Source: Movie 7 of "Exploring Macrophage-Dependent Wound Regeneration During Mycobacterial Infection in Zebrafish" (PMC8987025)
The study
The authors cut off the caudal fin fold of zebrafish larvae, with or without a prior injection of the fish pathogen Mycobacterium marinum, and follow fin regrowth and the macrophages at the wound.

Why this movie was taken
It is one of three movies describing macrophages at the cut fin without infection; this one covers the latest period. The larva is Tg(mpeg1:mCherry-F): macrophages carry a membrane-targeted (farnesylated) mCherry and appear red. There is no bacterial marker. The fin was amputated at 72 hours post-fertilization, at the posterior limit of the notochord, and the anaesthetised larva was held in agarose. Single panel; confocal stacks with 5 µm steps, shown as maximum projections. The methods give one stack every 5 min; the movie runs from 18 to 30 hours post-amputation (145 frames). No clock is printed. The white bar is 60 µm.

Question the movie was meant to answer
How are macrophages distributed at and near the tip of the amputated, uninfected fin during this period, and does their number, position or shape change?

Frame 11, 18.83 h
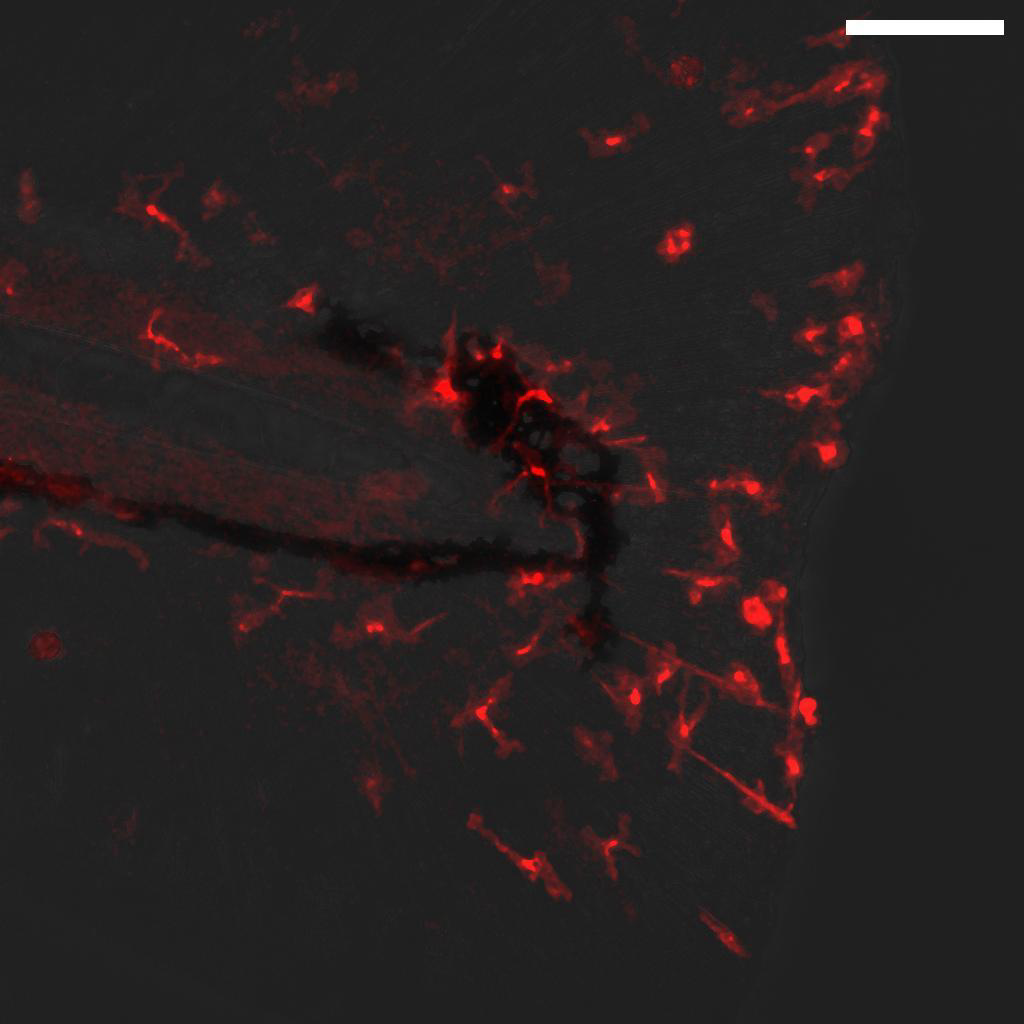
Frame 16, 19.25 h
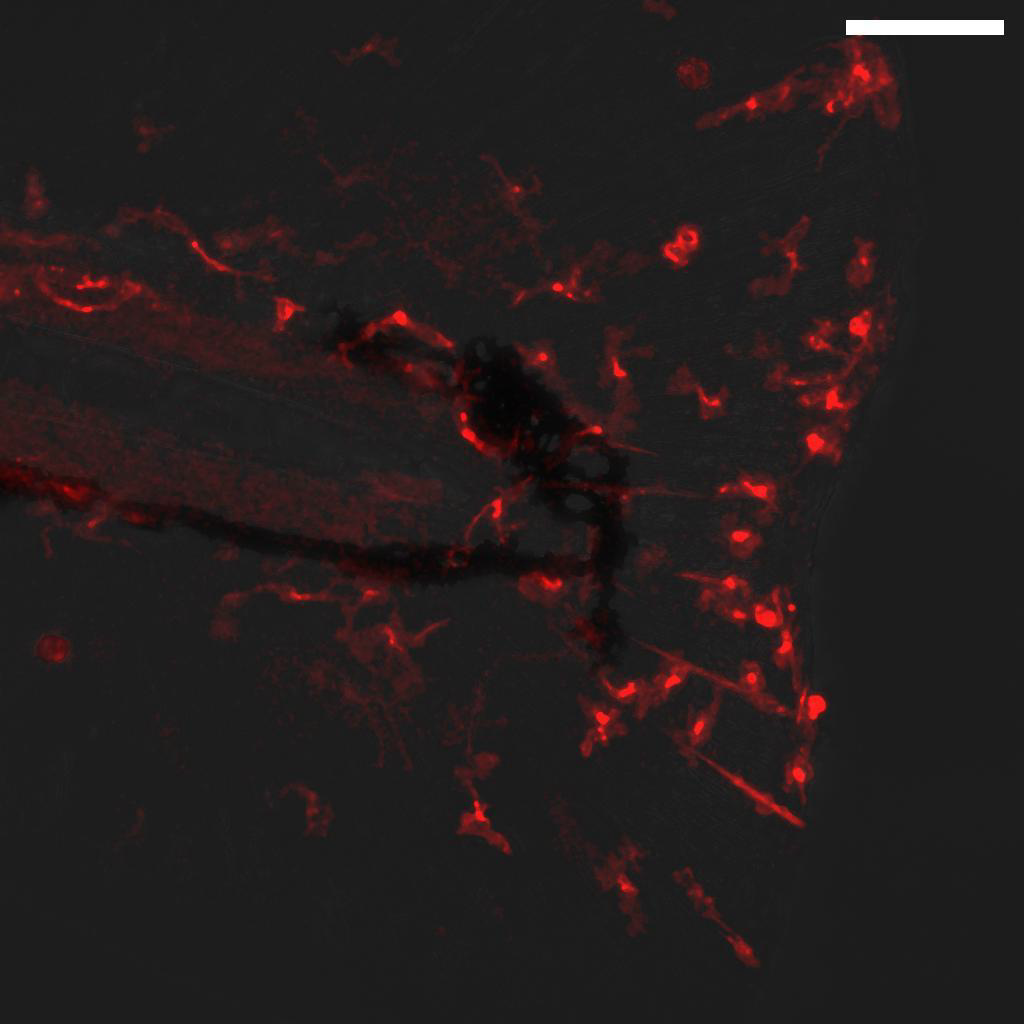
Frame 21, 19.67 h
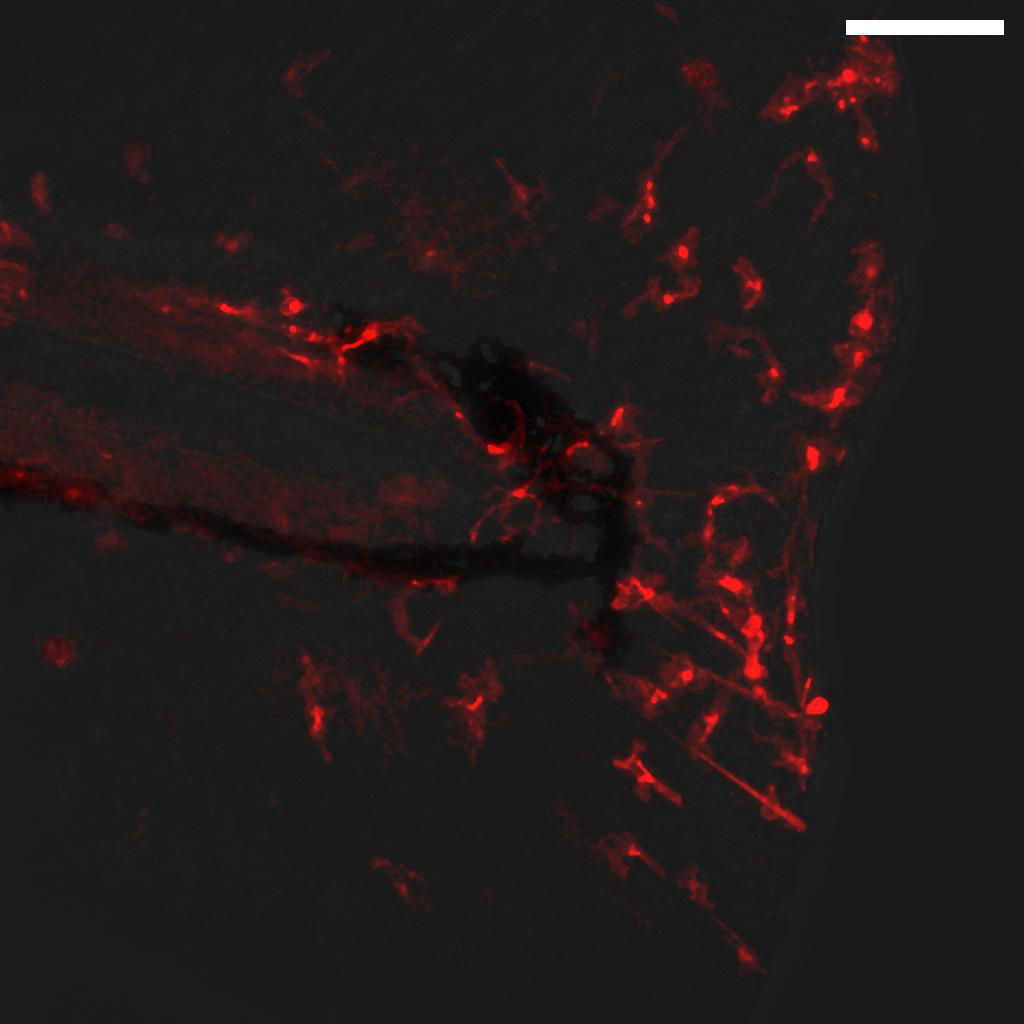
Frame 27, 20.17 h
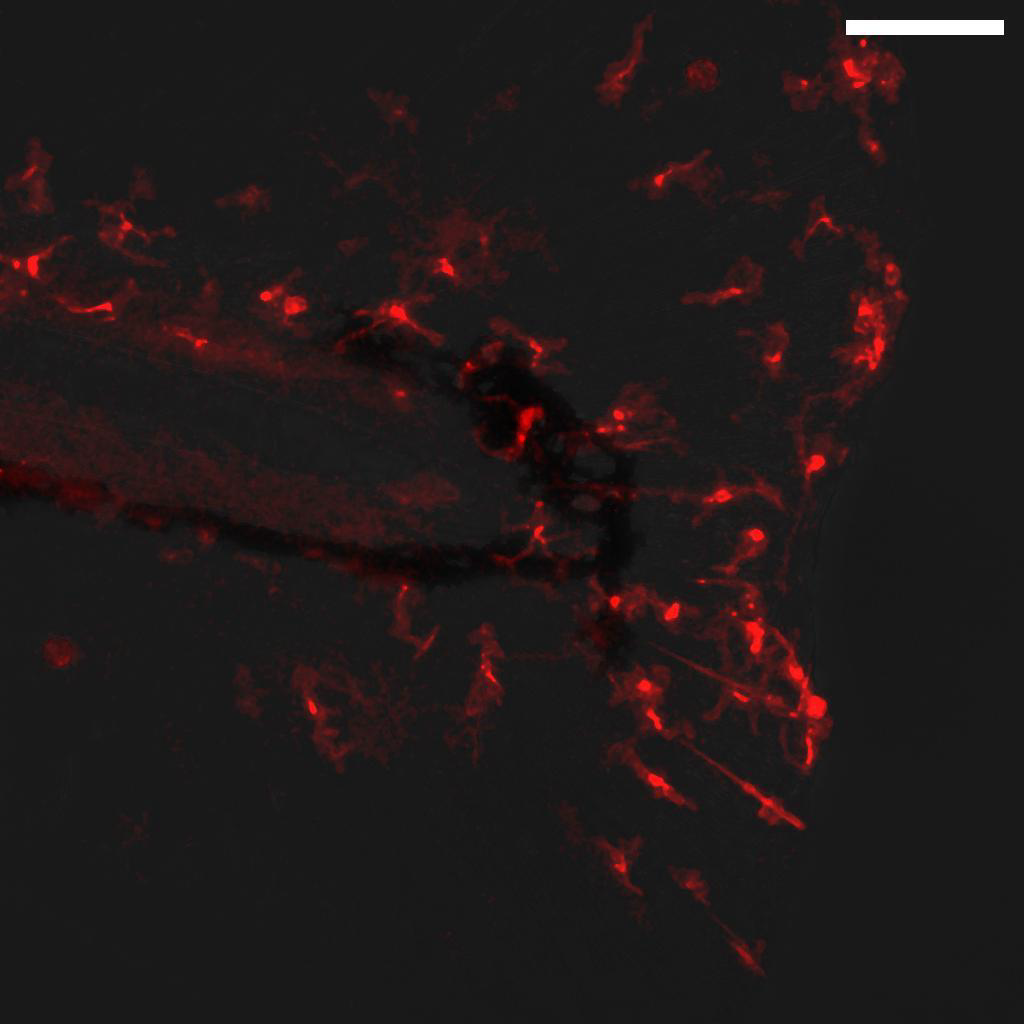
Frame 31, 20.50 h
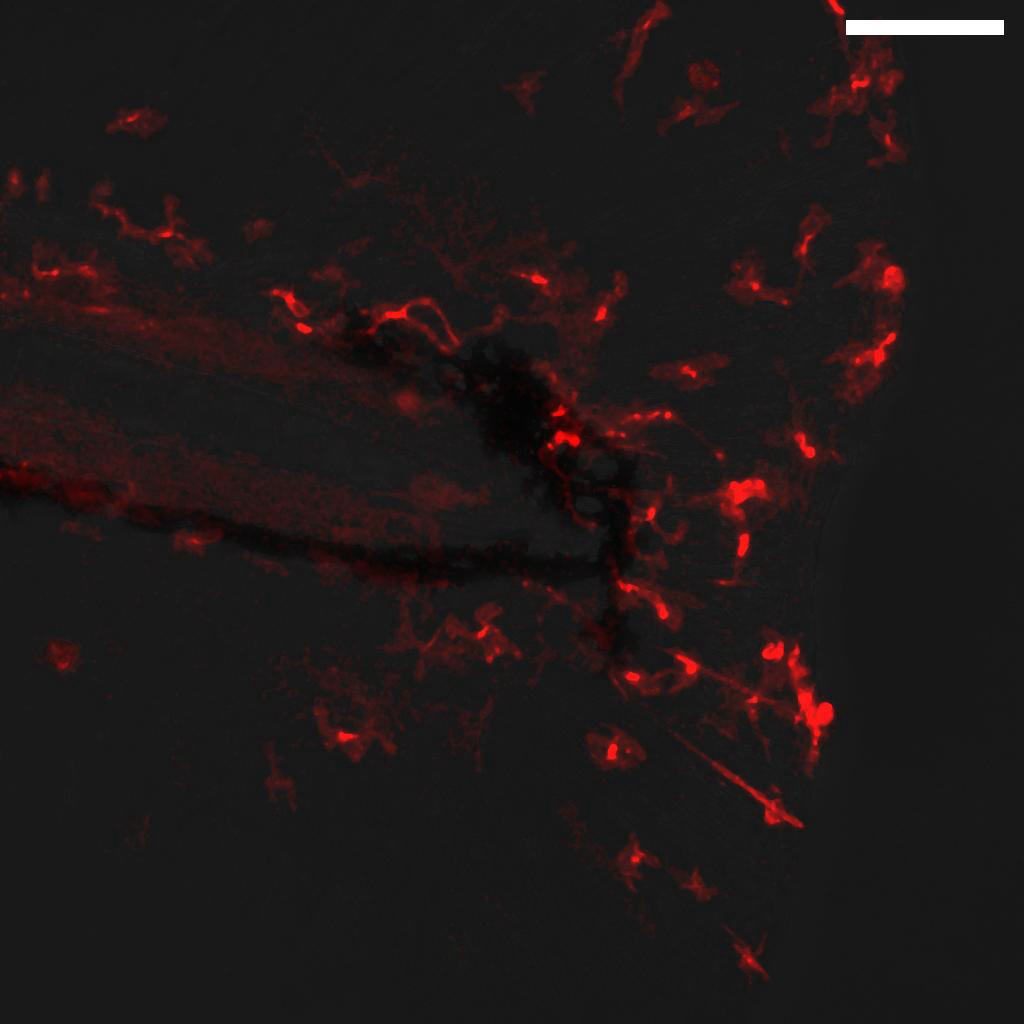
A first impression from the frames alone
Macrophages reuse fixed straight guides, some of which stay labelled after cell bodies leave. Seen: macrophage bodies slide along or stretch over straight lines that stay nearly fixed relative to the pigment and run nearly parallel to the fold's striations. The lines differ. The upper track disappears by 26.33 h once its cells have left and is redrawn only under a cell at 27.17-27.25 h. The lower track and the thin line from about 22.9 h outlast their bodies for hours. Established: membrane-targeted mCherry marks macrophage membrane, and actinotrichia run along the fin-fold axis and are known to guide fin mesenchyme. Inference: macrophages use actinotrichia, or nerves, as rails and leave either very thin anchored processes or deposited membrane on some of them. Membrane left on collagen rods would be a trail that later cells could read.

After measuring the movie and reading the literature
Wound macrophages reuse straight lines; one slides
In one regrowing fish fin, macrophages repeatedly stretch along a few straight lines that stay visible between visits, and one of the four lines is not a fixed rail, because it shifted about 17 micrometres along its own length.

What cannot be shown comes first. There is no collagen or nerve label, the stacks have 5 µm steps, and this is one larva. Nothing here identifies the lines or shows membrane left behind without a cell. In 0 of 61 late frames was the best line free of neighbouring label.

A cut fin fold is stiffened by actinotrichia, straight tapered collagen needles that fan out to the edge. The first reader proposed that macrophages use such needles as fixed rails and leave label on them.

The lines are real. After alignment to the pigment, low-percentile projections keep four straight lines and suppress most moving cells. The upper track is a stretched cell running to a bright ball at the fin edge; it breaks up after frame 91 and returns only under cells. The central line keeps its place for twelve hours, the thin one from about 22 h, though the thin one passed a later template test in only one of four windows.

The lower line is the informative one. Early on it is thick and knobbly. Later it is a slender needle that different macrophages touch, straddle and leave. It was detected in 55 of 61 late frames, against 3.9% for random placements, and in 31 of 32 frames with no bright body on its middle. So its label outlasts bright bodies. Because dimmer cells are always near, thin living processes can explain that.

One part of the claim is wrong for one of the four lines. Between frames 36 and 52 the lower line's outer end moved about 17 µm toward the body along its own axis. The edge ball moved under 2 µm and the fin edge about 2.5 µm, with poor matching. The inner labelled end moved the same way, but length estimates are too noisy to prove a rigid rod. This was one event. Whether cells pulled it or local tissue carried it is untested.

My reading is cell membrane along actinotrichia (~55%). Spindle-shaped cells without rods are the main rival (~25%). Deposited trails (~10%) and trails read by later cells remain untested.

No clear repeat was found in 2 of 2 earlier movies, whose display could hide faint lines. The passages, Figs 2-4 and supplement page I viewed do not report it. Nearest is PMC11409509, where osteoclasts wrap, elongate along and destroy single actinotrichia. What may be new is the cell type, the wound and the persistence. A live collagen dye imaged with macrophage membrane would decide.

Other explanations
1. Thin processes of resident spindle-shaped mpeg1+ cells, no rod needed (~25%). For: upper track behaves so; a cell is always near the lower line; a process could also slide. Against: lower line stays needle-straight while several cells come and go.
2. Sensory axon or remnant (~8%). For: straight; central line crosses pigment. Against: free ends and a 17 µm shift of the lower line; no marker.
3. Debris, vessel, skin edge or rod autofluorescence (~8%). Against: other rods are not red; brightness changes with cells.
4. Artefact (~4%). Against: survives registration; 55 of 61 frames versus 3.9% of random placements. Codec leakage contaminates green, so green is not used as evidence.
For the shift: local tissue movement carrying the rod is not excluded. Ball, pigment and edge moved far less (0.3-2.5 µm), but edge matches were poor and other local landmarks matched at 0.4-0.6.

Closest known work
Nearest: PMC11409509 (opened). TRAP+ osteoclasts attach to single actinotrichia, envelop them, elongate along them and degrade them in hours; actinotrichia move, and degrading ones shift proximally. Same: cells stretched along single rods, rod movement. Left as new, if the line is an actinotrichium: mpeg1+ cells at a larval wound about 4 days old, repeated use by several cells, and a line that persists rather than vanishing.
PMC7591588 (opened): mesenchymal pseudopodia encircle actinotrichia and align them in culture; other cell type.
Abstracts only: PMC5805328, PMC13120675 (mesenchyme guided by actinotrichia); PMC8484481 (collagen guides endothelium); PMC5790375 (collagen projections at wounds); PMC11081009 (retraction fibres, migrasomes); PMC6549298 (macrophages on long rigid fibres).

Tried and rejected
- Cell-free label: 0 of 61 frames qualify.
- Thin line by template: 1 of 4 windows.
- Late back-and-forth sliding: end correlations 0.41 (n = 30) and -0.58 (n = 11), inconsistent.
- Rigid length: 126-198 px, too noisy.
- Striation direction and moment-based line angles (contaminated).
- Green channel as rod image: codec leakage.
- Fin-edge position by darkest pixel: unstable; phase correlation used in a check.

